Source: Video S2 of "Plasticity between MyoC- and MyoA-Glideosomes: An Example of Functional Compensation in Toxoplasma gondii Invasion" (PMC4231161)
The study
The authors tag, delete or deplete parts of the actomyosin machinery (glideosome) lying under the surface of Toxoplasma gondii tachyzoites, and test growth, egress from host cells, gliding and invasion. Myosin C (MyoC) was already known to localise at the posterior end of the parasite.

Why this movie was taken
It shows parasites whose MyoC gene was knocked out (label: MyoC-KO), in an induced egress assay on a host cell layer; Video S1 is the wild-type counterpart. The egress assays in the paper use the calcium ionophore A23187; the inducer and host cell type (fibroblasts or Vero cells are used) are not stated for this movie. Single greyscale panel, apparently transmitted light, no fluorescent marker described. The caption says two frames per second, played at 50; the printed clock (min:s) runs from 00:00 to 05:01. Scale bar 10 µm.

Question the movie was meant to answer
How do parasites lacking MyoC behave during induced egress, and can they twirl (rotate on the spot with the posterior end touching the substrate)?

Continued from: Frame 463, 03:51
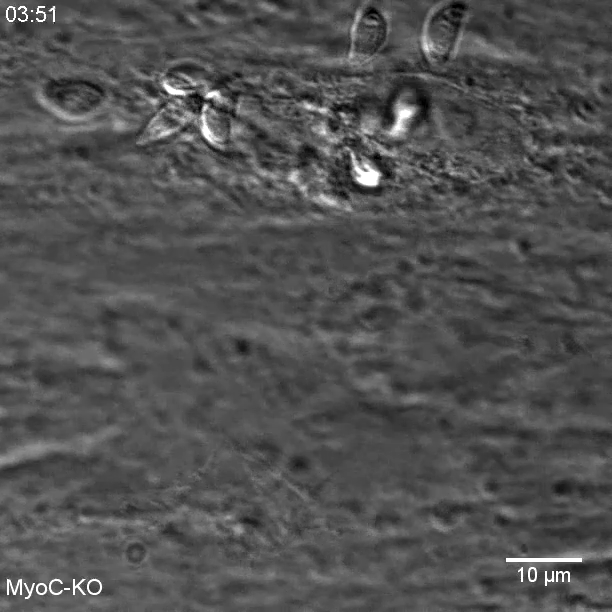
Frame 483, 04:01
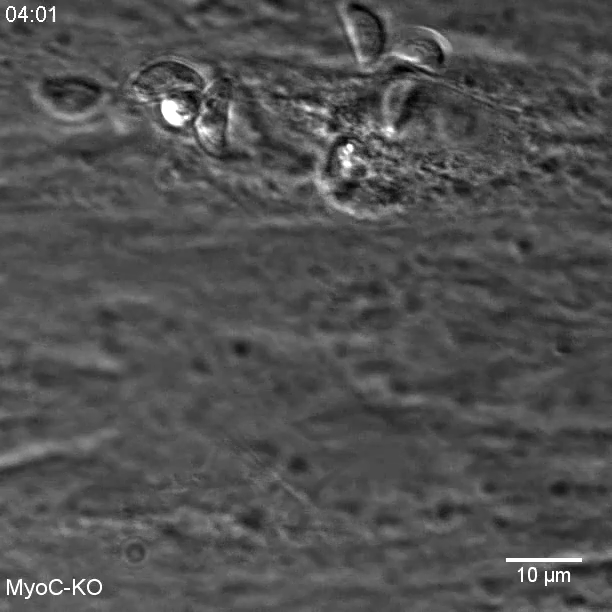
A MyoC-knockout parasite in the left-hand group sweeps and then lifts, as expected for a twirl cycle. Its tapered free end swings clockwise in this view by roughly 40° between 03:51 and 03:58. The body then shortens and stands compact and highly refractile by 04:01, within about 3 µm of its inner end. MyoA traction around an attached end probably drives both steps, while the parasite above does the reverse, flattening into a crescent about 9 µm long.

The rightmost uppermost parasite lies flat until 03:58, leans clockwise at 03:59, appears end-on at 04:00, then drops by 04:01 with its free end pointing well away from where it began. The clockwise lean before lifting suggests a clockwise turn, but the direction is lost while it is end-on. The parasite beside the host nucleus tips down more slowly.

Below the cluster, the bright upright body gives way to a rounded, granular profile about 10 µm wide. This is larger than one tachyzoite, so overlapping parasites or swelling host or vacuole remnants are possible. The farthest-left parasite stays still.

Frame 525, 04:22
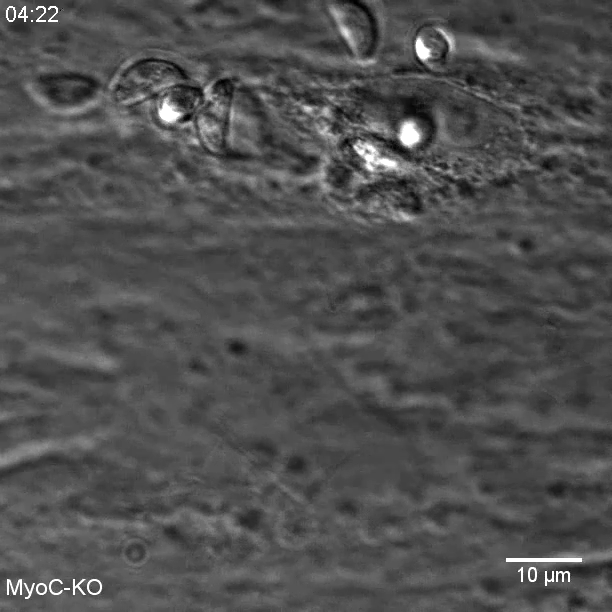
The MyoC-knockout parasites are still righting and tipping over two minutes after egress became visible, so MyoA-driven traction is probably still working. The rightmost uppermost parasite gives the best sequence. Its free end points to one side until 04:03, the body stands near end-on between 04:04 and 04:06, and by 04:07 it has tipped out on the other side, which would complete a clockwise turn begun at 03:59. It then changes mode: lying down, it swings roughly 60° counterclockwise by 04:14 and back again by 04:20, before standing at 04:22, all within roughly 4 µm. Back-and-forth, or pendulum, movement is a known tachyzoite mode besides twirling (PMC11631758).

The parasite beside the host nucleus brightens as it lifts, stretches out by 04:18, then stands end-on. In the left-hand group, the upright parasite's bright edge shifts around its rim while it wobbles, suggesting changing tilt or possibly spin.

Below the cluster, a refractile body separates from granular material and the 10 µm outline breaks up, favouring a parasite overlapping probable host or vacuole remnants over one swollen structure. Several siblings stay flat.

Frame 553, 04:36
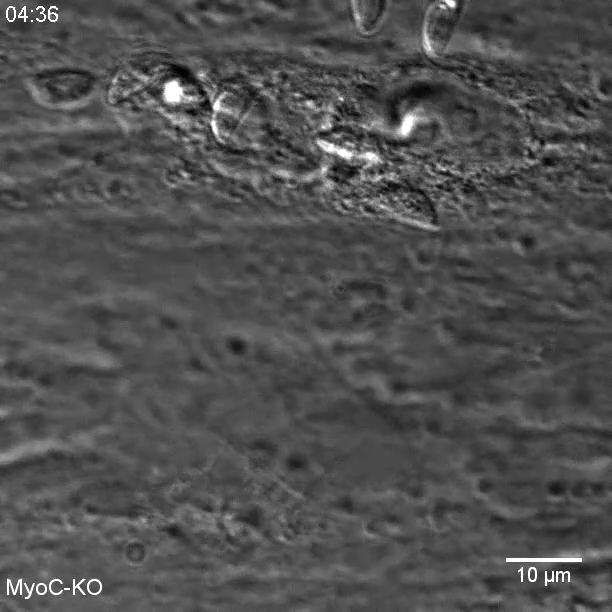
The MyoC-knockout parasites are still pivoting, and the refractile body below the cluster behaves like a live parasite. It rises from a slanted to a compact, upright profile by 04:26, stays within about 2 µm until 04:32, then tips over and lies slender, about 8 µm long, by 04:36. This supports the earlier reading of a parasite among remnants.

The rightmost uppermost parasite drops from end-on by 04:23 and flips clockwise by roughly a quarter turn by 04:24. Its free end then swings counterclockwise in this view, by roughly 40–50° up to 04:32, before leaning partly back, while its lower end stays within 1–2 µm. One attached end therefore probably acts as the hinge, with MyoA supplying traction. The return swing fits back-and-forth motion rather than continued twirling. The parasite beside the host nucleus also tips down around a nearly fixed end.

The other uppermost parasite withdraws lengthwise by about 3 µm, too slowly to be brisk gliding. The farthest-left one stays still. A focal shift at 04:36 makes the final outlines unreliable.

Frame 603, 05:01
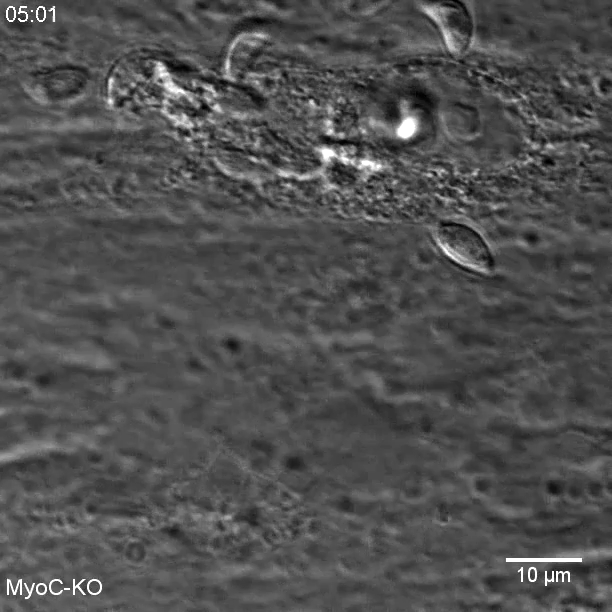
A MyoC-knockout parasite now glides clear of the infected cell and then twirls. The body that lay below the cluster leaves the granular remnants from 04:36 to 04:44, travelling about 8 µm, roughly 1 µm per second, and curving into a crescent on the way. From about 04:43 to 04:50 its tapered free end sweeps some 140° clockwise in this view around the blunt end. It stands end-on at 04:52, emerges on the opposite side at 04:53 and swings clockwise again to 05:00, ending past its starting direction, all within about 3 µm. This fits a complete clockwise turn, although the half passed while upright cannot be followed. Past the granular edge, no vacuole exit can be holding it. The fixed end is the rounded one, so it is probably posterior, as in wild-type twirling (PMC3906025). MyoA is probably driving both the glide and the turn.

A second sibling leaves the upper-left cluster between 04:48 and 04:57, lifting at 04:52 and shifting about 6–8 µm, then bows into a crescent, so egress is still staggered. The parasite beside the nucleus draws up and stays refractile, while the farthest-left one remains still.

MyoC is therefore dispensable for egress, gliding, righting and twirling in these parasites.

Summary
Toxoplasma tachyzoites leave host cells when calcium triggers secretion of a vacuole-damaging perforin and of adhesins, which MyoA and actin pull rearward. MyoC sits at the posterior end, so its loss might have disturbed egress or twirling. None of these molecules is labelled here.

The MyoC-knockout parasites stayed in a radial rosette, with no clear movement, for over two minutes. A refractile body, the first parasite emerging, appeared at the rosette's corner from about 02:10. By 02:35–02:47 the common centre was lost and parasites were spreading out, probably as MyoA-driven traction broke their posterior connections.

Egress was staggered: at least three parasites were pivoting by 02:59, and another left the cluster at 04:48–04:57. The first parasite twirled through about 380° clockwise in 9 s (02:50–02:59), staying within a few micrometres. Others repeatedly stood on end, tipped over and swung. One glided about 8 µm away at 04:36–04:44, then swept clockwise, stood up by 04:52 and came down again by 05:00. At 05:01 most remained close to the granular remains of the infected cell.

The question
The movie answers yes for these parasites: without MyoC they can egress (02:35–02:59), glide (04:36–04:44), right themselves (03:27–03:32, 03:38–03:40) and twirl. The best twirl is the lower-left parasite's continuous clockwise turn at 02:50–02:59. A second parasite swept more than a quarter turn around a nearly fixed end (03:02–03:07). Another apparently completed a clockwise turn beyond the granular remnants (04:43–05:00), where no vacuole exit could hold it. In the two turning parasites with clear outlines the fixed end was blunt and the free end tapered, so contact was probably posterior. Wild-type tachyzoites likewise twirl clockwise on the posterior end (PMC3906025).

The posterior end is identified only by shape, and rotation cannot be followed while a parasite is end-on. In the wild-type movie, rosettes loosen by about 02:02 and are dispersed by 02:20, but the time of induction is not given in either. One mutant vacuole therefore cannot exclude slower or less efficient behaviour. MyoA is a likely motor, since it and MyoC overlap in function (PMC4711953), but nothing here shows which motor acts.

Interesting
1. Some free ends swing back instead of turning one way (03:29–03:32, 04:10–04:20, 04:24–04:32). Back-and-forth gliding is a known tachyzoite mode, and a single cell has been filmed switching from it to twirling (PMC11631758), so MyoC loss need not be the cause; slipping grip or passive recoil could also explain it. Confidence is moderate for the reversals, low for MyoC involvement. Scoring reversals in apically and posteriorly marked knockout, complemented and wild-type parasites would test it.

2. Siblings differ strongly: the farthest-left parasite moves little after about 03:40, while others keep pivoting. Calcium signalling, adhesin secretion or surface contact could differ between them. The difference is clear, its cause unknown. A calcium reporter with a microneme-secretion assay, tracked per parasite, could distinguish these.

3. The infected cell's probable nucleus gains a sharp outline and one prominent nucleolus by 05:01. Perforin damage, ionophore or parasite traction might have made the host cell retract or die, but focus also changes. Confidence is low. Z-stacks with a membrane-impermeant DNA dye, comparing neighbouring uninfected cells and perforin-deficient parasites, would test it.

